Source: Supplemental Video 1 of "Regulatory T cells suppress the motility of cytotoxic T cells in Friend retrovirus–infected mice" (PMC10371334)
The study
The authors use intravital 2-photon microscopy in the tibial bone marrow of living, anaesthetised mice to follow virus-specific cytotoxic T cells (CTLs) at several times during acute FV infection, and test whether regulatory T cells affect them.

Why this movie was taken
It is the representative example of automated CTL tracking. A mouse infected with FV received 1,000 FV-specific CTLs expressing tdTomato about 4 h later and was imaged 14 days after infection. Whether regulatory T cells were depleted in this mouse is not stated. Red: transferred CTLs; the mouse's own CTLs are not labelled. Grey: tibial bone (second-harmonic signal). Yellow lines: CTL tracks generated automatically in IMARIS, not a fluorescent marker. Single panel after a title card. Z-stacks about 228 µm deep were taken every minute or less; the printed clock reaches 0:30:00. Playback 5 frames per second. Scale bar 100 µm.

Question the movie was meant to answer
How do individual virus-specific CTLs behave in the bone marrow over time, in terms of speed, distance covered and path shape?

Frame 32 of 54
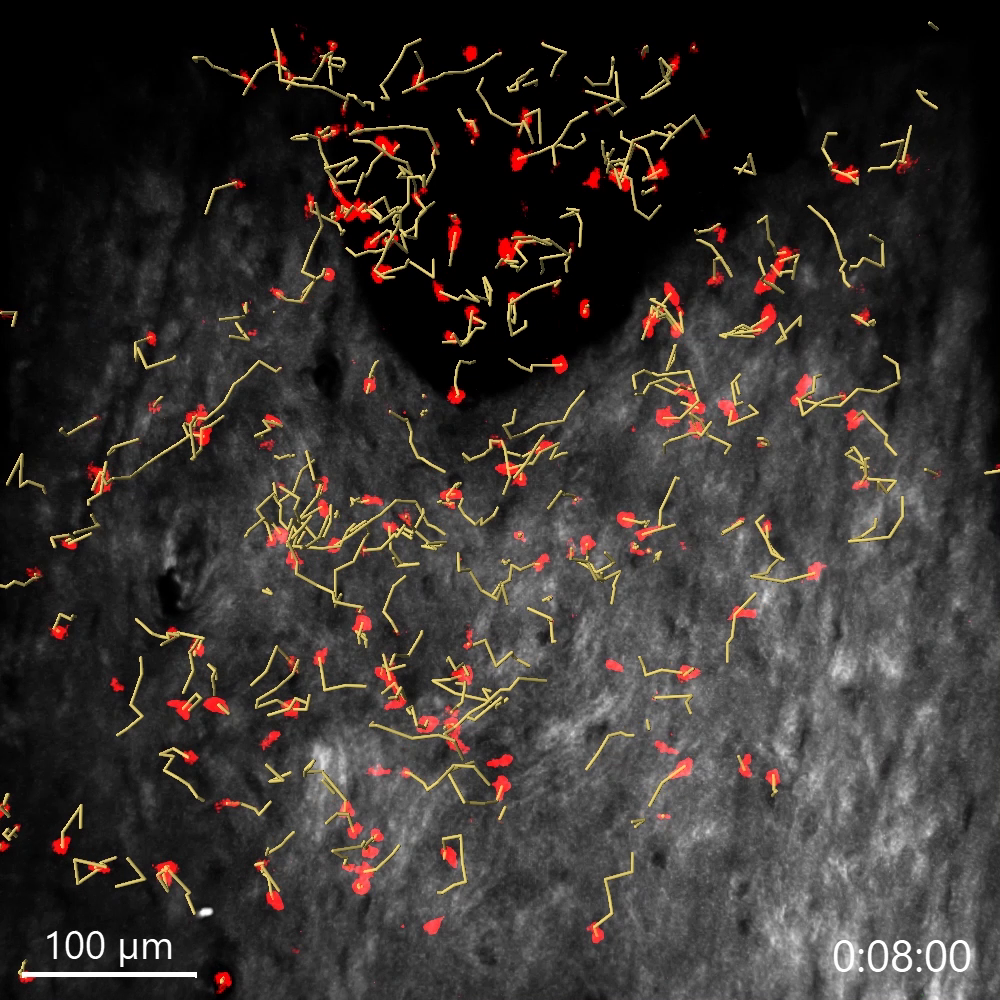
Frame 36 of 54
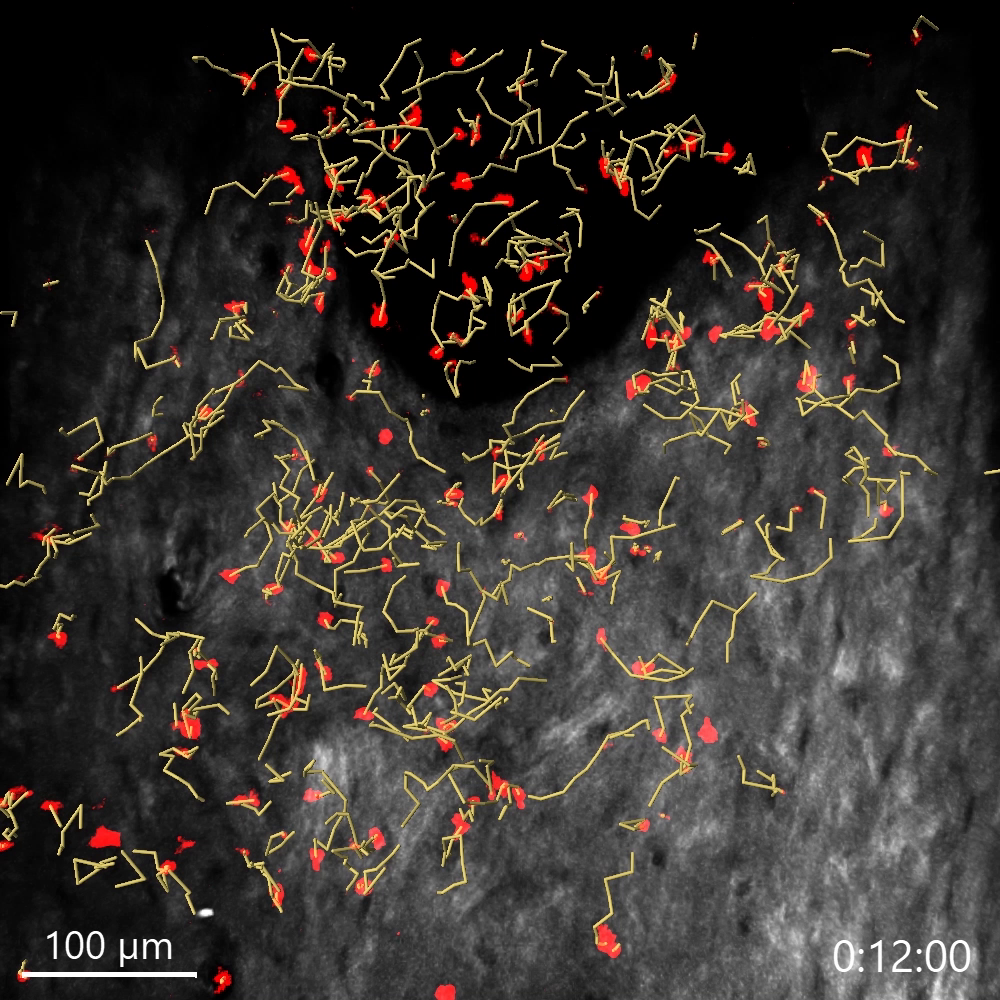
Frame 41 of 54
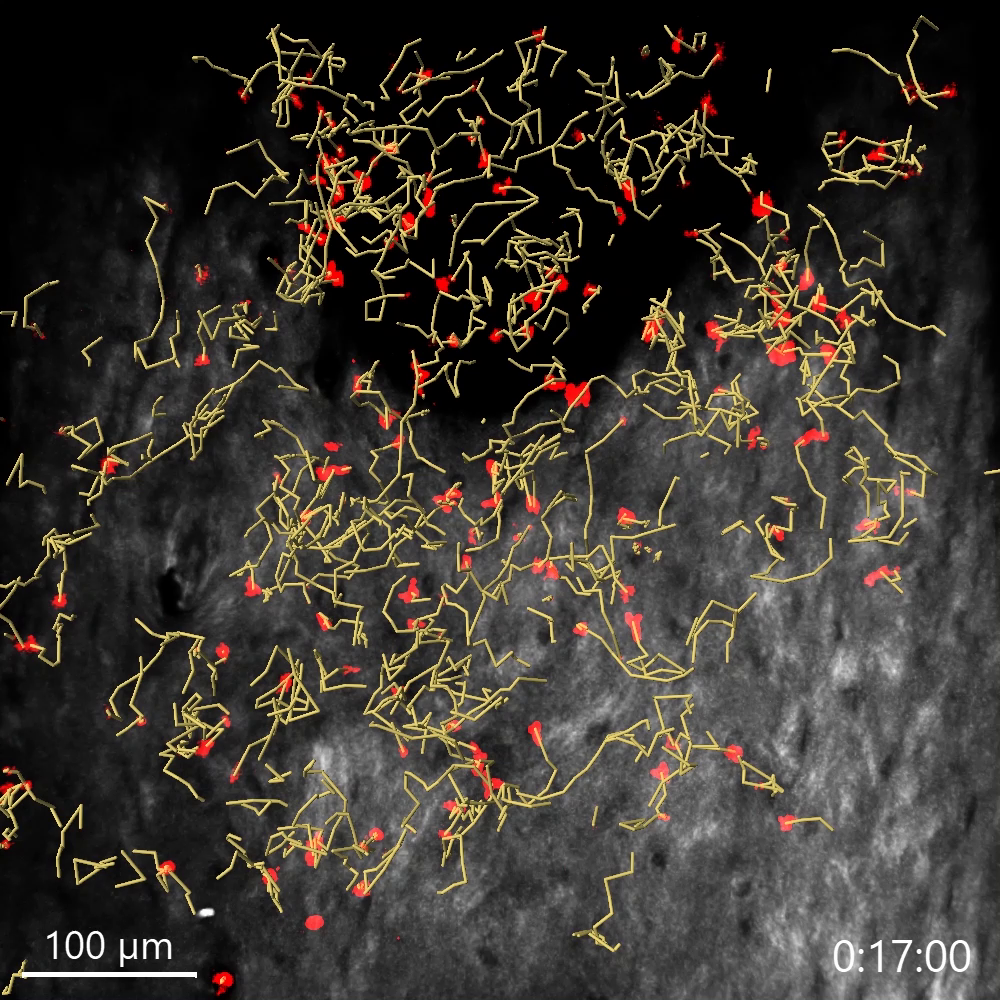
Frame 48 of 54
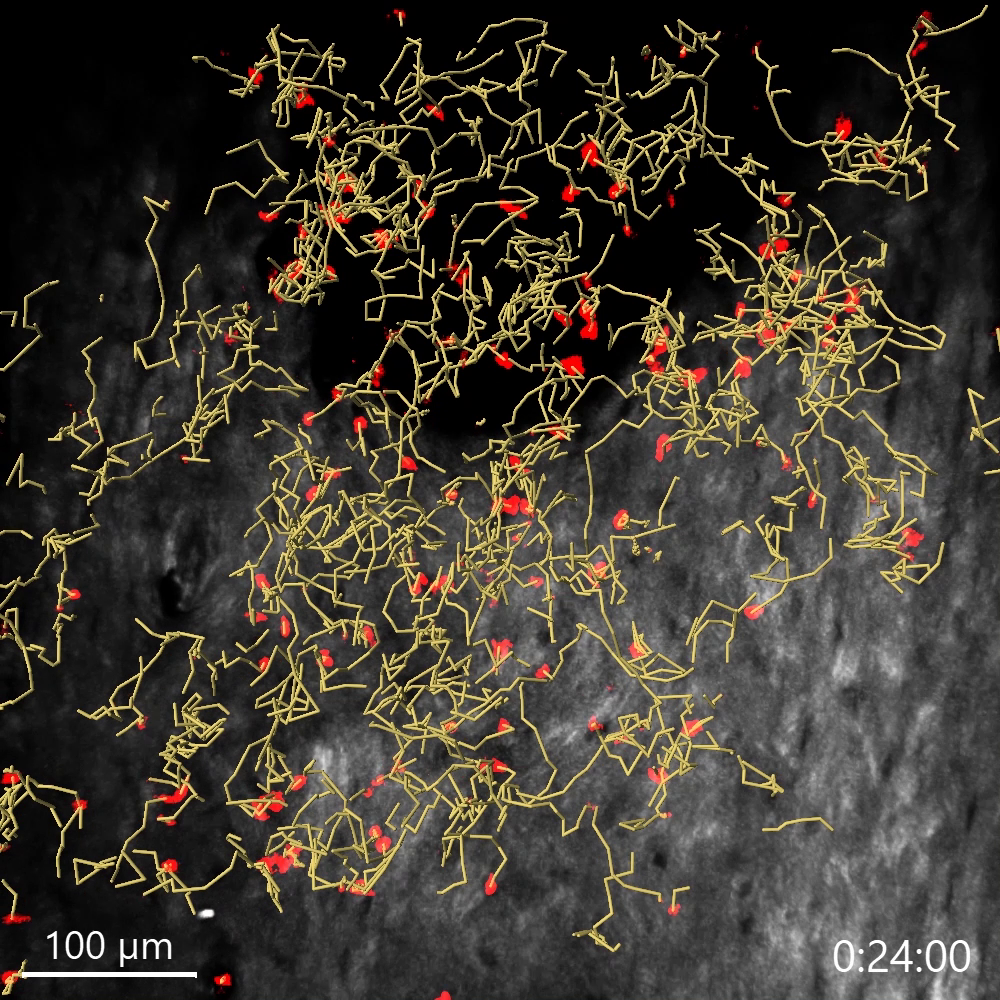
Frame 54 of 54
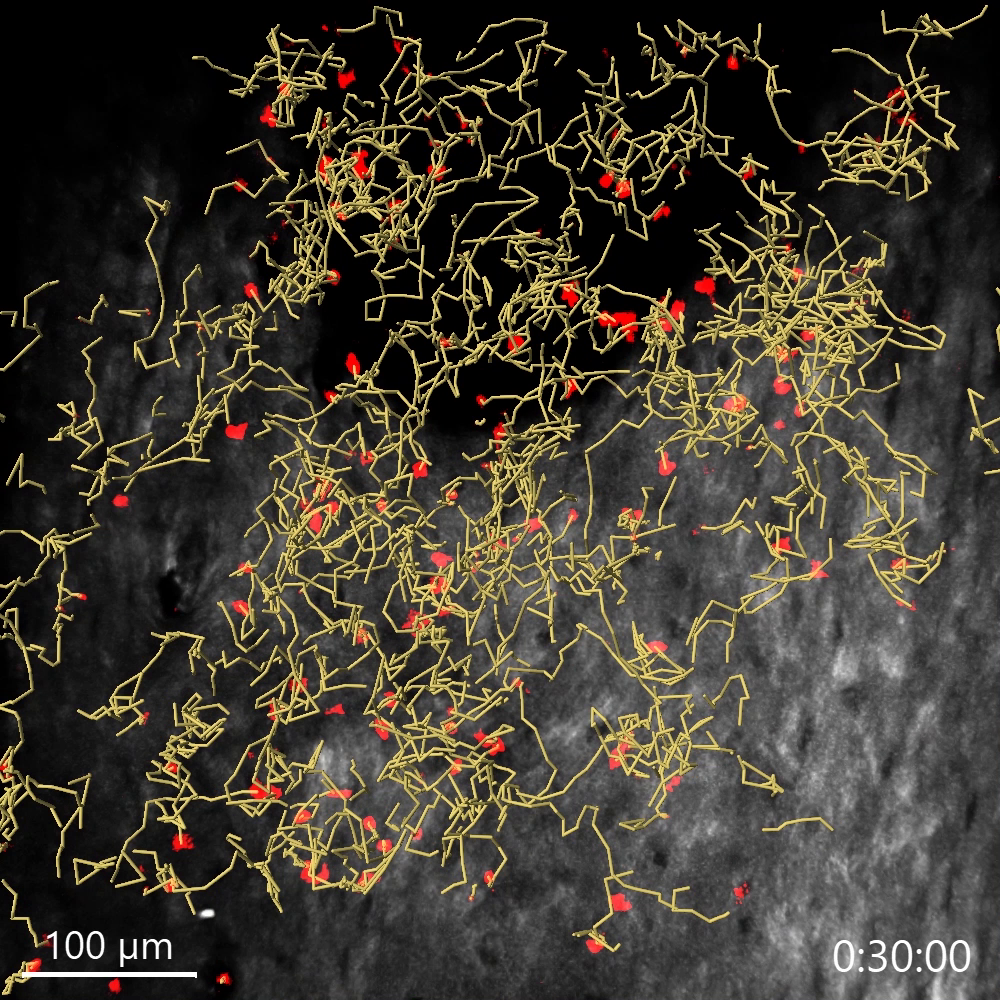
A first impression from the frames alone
CTLs gather late in a strip that was almost unvisited for the first 20 minutes. Seen: only a few CTLs are near this strip at 20-22 min. By 24-26 min several lie close together there, and at 30 min several form a tight row along the bone margin, while cells elsewhere stay dispersed. Inference: an infected cell, a dying cell or a first arrested CTL may have begun to attract others, as in the swarming described for activated CTLs in other systems. Random encounter, or depth drift bringing a populated layer into view, could look the same.

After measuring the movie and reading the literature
Late T-cell gathering looks like chance meetings
Killer T cells do come briefly close together late in this film, but the gathering is small and short, is matched by 11 others in the same film, shows no more directed movement than chance gives, and partly looks new because the bone edge beside it retreated.

What cannot be tested comes first. The movie is a projection with infected cells unlabelled, so depth, targets and chemokines are out of reach, and the other four movies are too narrow to test repetition. This is one event in one movie.

Virus-specific killer T cells were filmed for 30 minutes beneath and beside the tibial bone. The first reader saw CTLs gather late in a strip of the bone-free gap and suggested swarming.

The close groups are real. Several CTLs lie together at 24-25 min and a row lies near the margin at 30 min. They are two groups about 33 µm apart. At the first, the local count goes from 2-5 to 8 for two frames and then falls unevenly to 3. The part of the strip that was gap from the start did fill, from 1.15 to 2.86 cells per frame, a rise matched by only 2.6% of shifted placements. That favours the reader, though the spot was picked because it filled.

'Almost unvisited' does not hold for the whole strip. The bone margin retreats 25-49 µm while the bone shifts sideways by at most 2-3 pixels. The surrounding box held 6.15 cells per frame in the first 20 minutes and 8.29 in the last seven. In the last frame 6 of 8 of its cells stand outside the original gap, on ground where cells were already visible early. The retreat suggests axial drift or tilt, which is inference. It does not explain the 24-minute knot, which sits in the original gap.

Size is not special: 11 other episodes in this movie match it, and peak crowding (9.5 cells) does not exceed a static-density surrogate (10.3). CTLs in the strip move at 5.3 µm/min, against 5.6 elsewhere, so there is no arrest.

Direction was tested by linking cells. The inward bias at (610,340) px is the strongest of its window (z 3.5, 92 steps). But some place in the movie reaches this in 19% of step-shuffled movies and in 86% when whole tracks are rotated, keeping persistence. It fades to z 1.5 at 34-85 µm and 0.0 at 45-114 µm. Power is limited: an injected 50% bias reached only z 2.9, so weak or local attraction remains possible.

The paper's six figures plot motility, contacts and killing, not local gathering over time. The nearest opened paper reports mostly unattracted search by liver CD8 T cells and warns that persistent walks mimic bias.

Chance meetings are the best account, by elimination. Swarming is not supported, and not fully excluded.

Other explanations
1. Attraction to an infected, dying or arrested CTL (about 6%). For: rise in the top 1-3% of places; inward bias within 74 µm. Against: track-rotation P 0.86 (15-130 px), 0.995 (15-60 px, z 2.75) and 1.0 (60-150 px, z 1.48); z 0.0 at 80-200 px; no slowing; dispersal. Power is low: an injected 30% bias gave z 2.0 and 50% gave 2.9, below the movie-wide threshold, so weak or local attraction is not excluded.
2. Depth drift bringing a populated layer into view as the main cause of the count rise (about 10%). For: margin retreat. Against: newly appearing (unlinked) cells are 16% in the box (of 85) and 17% elsewhere; stacks are 228 µm deep. Depth itself untested.
3. Lateral specimen drift (under 2%): bone shift at most 2-3 px; median late cell drift about 0.5 px/frame.
4. Yellow overlay hiding cells more elsewhere (about 2% as main cause). Total red area falls from 27,000 to 12,000 px as tracks accumulate. Overlay covers 1.1, 4.2 and 12.9% of the original-gap part at frames 34, 44, 54, against 5.1, 10.9 and 14.7% of the field. So the strip is less masked until late, a modest bias that narrows by frame 54 and cannot by itself create cells.

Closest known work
Nearest: PMC9580869 (passages opened). Most liver CD8 T cells search without detectable attraction; a minority show weak bias where T cells already surround a parasite; persistent walks can give an illusion of bias. Same: a directional test with a similar outcome. Differs: known target, 3D tracks, liver. Nothing is left as new here beyond one unproven event in retrovirus-infected marrow.
PMC7669268 (passages opened): CTL swarming via CCL3/CCL4 to cognate tumouroids; differs in sustained accumulation and directed movement of distant cells.
PMC6764016 (passages opened): CD8 clusters around Plasmodium-infected hepatocytes with recruitment depending on cluster size; visible target.
PMC11089113 (passages opened): same FV marrow model with PD-1 knockout CTLs; passages read report motility, no clustering.
PMC7187339, PMC7318612 (search abstracts only): motion artefacts in multiphoton imaging.

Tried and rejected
My first account, that background change was the main cause, was too broad: the knot in frame 48 lies in the original gap, so retreat explains part of the look of the strip and much of the row at 30 min only. First gap mask failed after frame 36 because of overlay; replaced. The left-edge ray jumps at frame 38 and gap area at frame 51; neither late value is used as drift. Rankings without a maximum-statistic null put (610,340) at the 99th percentile and in the top 0.2% of overlapping windows; a check gave P 0.19 with independent steps, and a check gave 0.86 keeping each track's persistence. The 15-60 px ring had no valid score in a check (its P of 0.0 is meaningless) and was rerun with a 20-step cutoff in a check. My nearest-neighbour links are short (median 4 steps, 806 tracks) and 2D, unlike the authors' 3D tracks.

